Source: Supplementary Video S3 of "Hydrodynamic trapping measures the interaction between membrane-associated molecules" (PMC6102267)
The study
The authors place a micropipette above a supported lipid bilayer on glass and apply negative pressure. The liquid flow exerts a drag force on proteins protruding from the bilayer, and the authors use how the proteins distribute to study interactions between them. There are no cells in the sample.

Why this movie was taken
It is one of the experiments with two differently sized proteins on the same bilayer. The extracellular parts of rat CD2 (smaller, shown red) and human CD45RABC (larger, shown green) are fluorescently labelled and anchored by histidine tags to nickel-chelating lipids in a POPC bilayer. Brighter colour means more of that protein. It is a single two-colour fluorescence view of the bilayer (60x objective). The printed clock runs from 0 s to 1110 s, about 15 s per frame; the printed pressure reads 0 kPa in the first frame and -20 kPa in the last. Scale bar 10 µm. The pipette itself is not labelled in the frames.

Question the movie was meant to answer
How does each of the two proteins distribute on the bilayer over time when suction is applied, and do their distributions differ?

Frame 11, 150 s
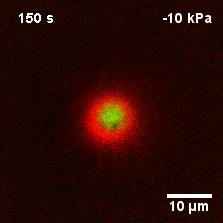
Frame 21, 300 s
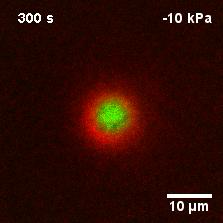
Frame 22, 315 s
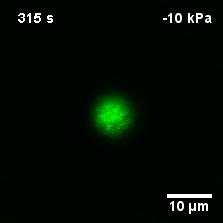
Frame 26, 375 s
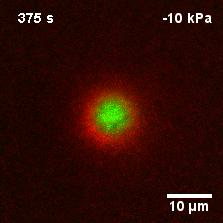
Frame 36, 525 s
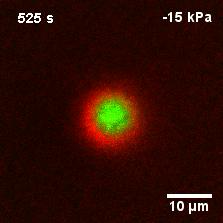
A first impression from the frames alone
CD2 exclusion deepens once, then the disc-to-ring ratio stays nearly constant although suction doubles. Seen: in the first CD2-only view the disc holds about 60% of the ring's signal above distant bilayer; by the later views at -10, -15 and -20 kPa it holds roughly a third each time, while the disc widens from about 5 to 9 µm. Inference: if drag simply favoured CD45RABC more at higher pressure, exclusion should keep strengthening. A plateau suggests either a packing limit, with extra CD45RABC enlarging the core and not densifying it, leaving a fixed free area for small CD2 between or beneath the tall ectodomains, or higher drag pushing CD2 in as hard as CD45RABC crowds it out. Blur from the ring could instead set an artificial floor, although the fixed spot is darker than the disc, so some disc signal is probably real CD2.

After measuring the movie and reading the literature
Central CD2 loss slows, but no clear plateau
In one recording where suction gathers a tall and a short protein on an artificial membrane, the short one is thinned out in the centre mostly during the first suction pressure; stronger suction then mainly widens the pattern and deepens the thinning only slightly.

First, the limits. This is one bilayer and one trap; no second CD2/CD45 movie exists to repeat it. The test meant to separate CD45 crowding from mere widening of the pattern was not decisive. CD45 in the core is clipped from -15 kPa on.

Suction gathers the tall protein CD45 in a core, and the short protein CD2 is left as a ring around a CD2-poor disc. The first reader said the disc deepens once and then keeps a constant fraction of the ring while suction doubles.

The numbers are broadly right. In the four CD2-only intervals, disc over ring, above local background, is 0.60, 0.39, 0.37 and 0.34, and the disc widens from 5.0 to 8.7 um. The wording is too strong. Without subtracting the rising background, the ratio falls at every step: 0.65, 0.58, 0.52, 0.49. All four frames at -20 kPa lie below all eight at late -10 and -15 kPa. The early drop is a steady decline throughout the first pressure, not a step. Against my reading, two-colour frames are flat from -10 to -15 kPa (0.30, 0.31), and the late trend is no larger than differences between imaging modes.

The reader asked whether CD2 lies on one curve against local CD45. Scaled to their maxima, eight late sets do, with 2.7% scatter against 10.7% for radius. But radius divided by core size gives 3.9%, and on the inner flank 3.5% against 3.1%. Adding three early sets favours CD45 (3.3% against 8.1%), though those are not at steady state. Without scaling there is no collapse. The paper's equation S15 does predict CD2 as a function of CD45 with pressure absent, so weak pressure dependence is expected; my data agree with that but do not prove it.

A limit in which CD45 widens without densifying is disfavoured: the core keeps brightening until it clips. The model also misses something: both pressure steps brighten ring and disc, and the ring then fades, also while CD2 imaging is off. Slow CD2 exchange is a possible, untested cause.

Simple blur is unlikely to create the disc signal, since a 1 um dark spot survives and the disc centre is slightly brighter in 12 of 12 later frames. Broad glare remains possible: in frames 52-62 the disc tracks the ring.

The paper reports the exclusion, plots it to 180 s, models it and explains it by shielding and competition for area. It compares two pressures for CD4 only. What is left is a modest, single-case extension.

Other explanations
1. Packing limit, extra CD45 enlarging the core without densifying it. Against: the core brightens until it clips (1% to 55%), the CD2 ratio still falls, and the paper finds CD45's effective area shrinks with density. For: slow late change. A limit above the clip is untested. About 15%.
2. Simple self-similar widening with time, not CD45-controlled. Fits the late inner flank as well; fails once early sets are included (inner 9.0% versus 3.7%), but those are not at steady state. About 25%.
3. Higher drag pushing CD2 in. Seen as brightening of ring and disc after 2 of 2 steps; drag is already within S15. About 25% as a transient contributor.
4. Ring light in the disc. A Gaussian blur of an empty hole needs sigma above 2.2 um at the later intervals to reach 0.33-0.39, yet a dark spot about 1 um wide stays visible (52-57 against 68-85) and the disc centre is brighter than r 1.8-2.7 um in 12 of 12 later CD2-only frames. Against my reading: the spot is not black, and disc tracks ring in frames 52-62 (slope 0.42, r 0.94), as a broad glare or pipette reflection would give. About 20% that this is most of the disc excess.
5. Bleaching: ring fading 162 to 143 over frames 21-26, with CD2 imaging off in 22-24, and distant signal rises, so not the main cause; about 10%.
6. Crosstalk: CD2-only frames have no 488 signal; disc 68 and 69 in adjacent two-colour and CD2-only sets. Minor.

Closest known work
PMC6102267 (source; opened in passages, Figs 3, 4, S7-S9 viewed) is nearest: same experiment, exclusion, mechanism and a model implying one CD2-CD45 curve. Left as new: only the later, -15 and -20 kPa measurements and the check of that curve, which was not decisive.
PMC3150282 (opened in passages): two-colour inverse correlation fitted to size-based exclusion at immune synapses; same style of pixel test, but between two membranes with binding, and no flow.
PMC6023006 (opened in passages): review noting flow-based separation of lipid-bound proteins, citing Jonsson, Gunnarsson and Hook 2011 (not opened).
PMC10199101 (opened in passages): steric cost of crowded tall glycoproteins on bilayers including CD45; reads antibody binding, not lateral exclusion.
Jonsson et al. PNAS 2012, hydrodynamic trapping (cited; not opened).

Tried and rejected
My earlier statement that local CD45 collapses the curves four times better than radius is withdrawn as evidence of mechanism: plain radius was a weak comparison, and scaled radius does nearly as well late. My earlier statement that core densification cannot be seen is corrected: the core does brighten until clipped. First centre search was off-centre and crashed (replaced). Two scripts failed and were rerun (rerun in 23, 37). One disc-versus-ring line for all late frames is weak (slope 0.19, r 0.63), so a single blur fraction does not explain everything. Constant ring height as in Fig. S7 is not seen. Literature searches found nothing closer.

